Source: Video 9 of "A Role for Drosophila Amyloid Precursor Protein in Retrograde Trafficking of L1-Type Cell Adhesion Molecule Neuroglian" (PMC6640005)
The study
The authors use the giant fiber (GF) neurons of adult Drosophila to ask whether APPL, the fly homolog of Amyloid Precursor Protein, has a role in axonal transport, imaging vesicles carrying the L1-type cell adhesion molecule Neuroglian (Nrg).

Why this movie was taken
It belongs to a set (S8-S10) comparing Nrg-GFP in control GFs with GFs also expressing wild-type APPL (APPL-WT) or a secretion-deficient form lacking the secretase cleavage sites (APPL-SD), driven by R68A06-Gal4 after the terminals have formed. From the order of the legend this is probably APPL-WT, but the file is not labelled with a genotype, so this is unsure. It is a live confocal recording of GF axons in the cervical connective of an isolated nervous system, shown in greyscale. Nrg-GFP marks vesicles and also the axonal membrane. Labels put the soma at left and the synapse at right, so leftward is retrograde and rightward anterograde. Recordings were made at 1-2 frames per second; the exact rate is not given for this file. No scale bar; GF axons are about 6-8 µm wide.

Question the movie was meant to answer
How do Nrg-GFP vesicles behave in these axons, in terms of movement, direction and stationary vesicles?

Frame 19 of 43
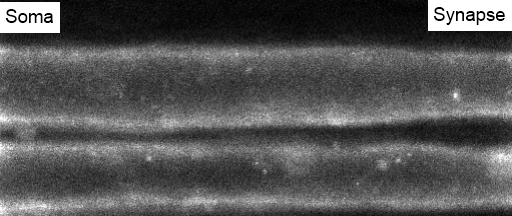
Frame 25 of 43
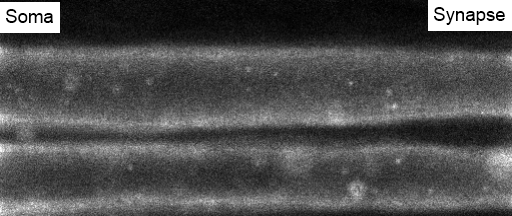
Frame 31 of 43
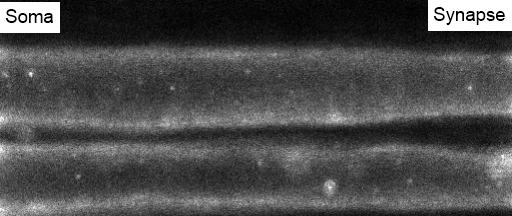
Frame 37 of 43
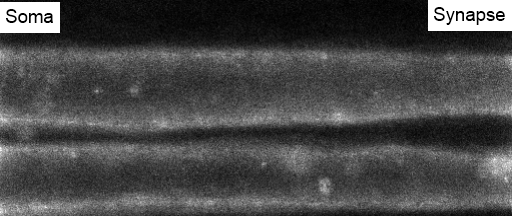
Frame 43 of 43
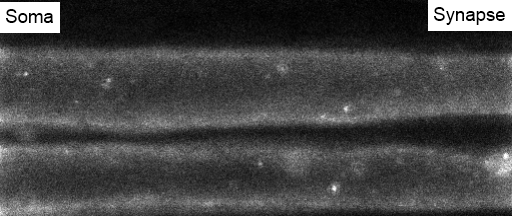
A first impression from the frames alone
A Neuroglian carrier seems to emerge at the axolemma, move inward and speed up toward the soma. A bright spot becomes distinct within or against the outer membrane by frame 37, stays close to it for a few frames, then moves into the axoplasm and somaward, with larger steps at the end. This sequence is what a newly endocytosed carrier recruiting dynein could look like, so it may show where axonal Neuroglian enters the retrograde pool along the shaft rather than at the terminal. Seeing it at the membrane does not prove that it formed there: a vesicle on a cortical microtubule rising into focus would look similar.

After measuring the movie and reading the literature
Vesicle leaving axon membrane: origin cannot be told
One fluorescent vesicle appears at the edge of a fly giant axon and then runs inward and toward the cell body, but a single thin optical slice cannot tell whether it formed there or, more likely, was a travelling vesicle rising into view.

Giant-fiber axons carry Neuroglian vesicles mostly toward the soma. The question is whether one vesicle is seen forming at the axolemma, which would make the shaft a source of retrograde Neuroglian. The tests that could decide this (adjacent focal planes, a surface-only tag, dynamin block) cannot be run on this single-plane movie. The origin stays untested.

The sighting holds, for one event. A spot on the upper membrane ridge is 9 SD above background in frame 37, peaks at 21 SD in frame 41, and moves 42 px somaward and about 12 px inward by frame 43. Drift is under 2 px and no frame is repeated. It moves slowly, then faster, but unevenly: 6.5, 3.9, 2.0, 8.2, 6.9, 14.3 and 8.8 px per frame.

Something was there earlier. A faint object on the ridge in frames 34-36 exceeds all 384 non-overlapping control windows. This does not settle the matter: a stationary patch fits as well as a moving one, although fitted centres drift 1.8 +/- 0.3 px per frame somaward. Before frame 34 nothing can be followed.

Brightness also cuts both ways. Integrated light climbs about fourfold from frame 36 to 38 while the spot lies on the membrane, then stays level to frame 43. Loading of a new carrier would do this; so would a vesicle entering a confocal section. Later, peak brightness falls while the spot broadens into a ring at level total light, which is a focus change. So this vesicle does move in depth, at least at the end.

Base rates favour passage. Here 19 of 22 mid-field onsets, and 44 of 84 in control movie S8, occur at least 12 px from any in-plane membrane. Over five movies there are 3 membrane departures among 183 onsets, and 6 arrivals; in this movie alone, 1 and 0. The S8 departure is visibly a blurred disc that sharpens as it travels; the S3 one is unreliable.

The source paper's Fig 5B shows retrograde traces that pause, change slope and begin mid-field, without distance from the membrane. The group's earlier paper describes bright retrograde vesicles that often change speed, which fits this track. Shaft endocytosis is documented in cultured neurons, so the idea is plausible, but this movie does not show it.

I put a passing vesicle at about 78%, new endocytosis at 12% and release from cortical docking at 9%. It is a low-priority lead.

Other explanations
1. Newly endocytosed carrier forming at the axolemma, then recruiting dynein: about 12%. For: on the ridge for frames 37-39, and in fainter form 34-36; integrated light rises in place and then plateaus; a stationary start is allowed. Against: the same rise is expected when a vesicle enters a confocal section; contact is not resolved; arrivals (6) are not rarer than departures (3) over five movies, though in this movie it is 1 departure and 0 arrivals. Forming a bright carrier within a few frames is fast (inference).
2. A pre-formed vesicle docked at the cortex, then released onto a microtubule: about 9%. For: the slow 2 px step in frame 39 before the run; bright slow retrograde vesicles frequently change speed (PMC5570280). Against: one event; docking not resolved.
3. Noise, drift or display artefact: below 1%; 8-21 SD in seven consecutive frames, drift under 2 px.

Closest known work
Nearest opened: PMC5570280 (passages), same neuron, cargo and group. Same: bright slow retrograde vesicles (0.2-0.4 um/s) that frequently change velocity, plus a fast class (1.2-1.4 um/s). Differs: endocytosis is placed at the terminal, with removal of L1 from the axon only suggested; no membrane departure in the passages read. Left as new: only the unproven start at the shaft membrane, in one event.
PMC12893284 (passages): clathrin, caveolin, flotillin and endophilin pits along axon shafts in cultured neurons, and axonal NCAM1 internalisation. Makes shaft uptake plausible; other species and cargo, and no live departure in the passages read.
PMC6126864 (passages): endo-lysosomal degradation of Neuroglian in fly sensory neurons during dendrite pruning, not axonal transport.
PMC7565815 (passages): clathrin vesicles in presynaptic terminals; shaft not addressed in the passages read.
PMC7511229 (abstract only): neurofascin delivery to soma and terminal membranes; delivery, not retrieval.

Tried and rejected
My first argument, that integrated light is constant from onset and so excludes loading, is withdrawn: it rested on Gaussian fits, whose fluxes themselves range 2.3-fold over frames 36-43, and aperture photometry shows a rise in frames 36-38. My claim that the spot was demonstrably creeping somaward before frame 37 is also withdrawn as proof. An aperture sum without bleach correction is biased by membrane fading and is replaced by a check. The first tracker missed the event and was rebuilt until it recovered frames 36-43. A greedy tracker for reference vesicles jumped between objects and is not used. Departure and arrival counts depend on distance limits and include stitching errors.

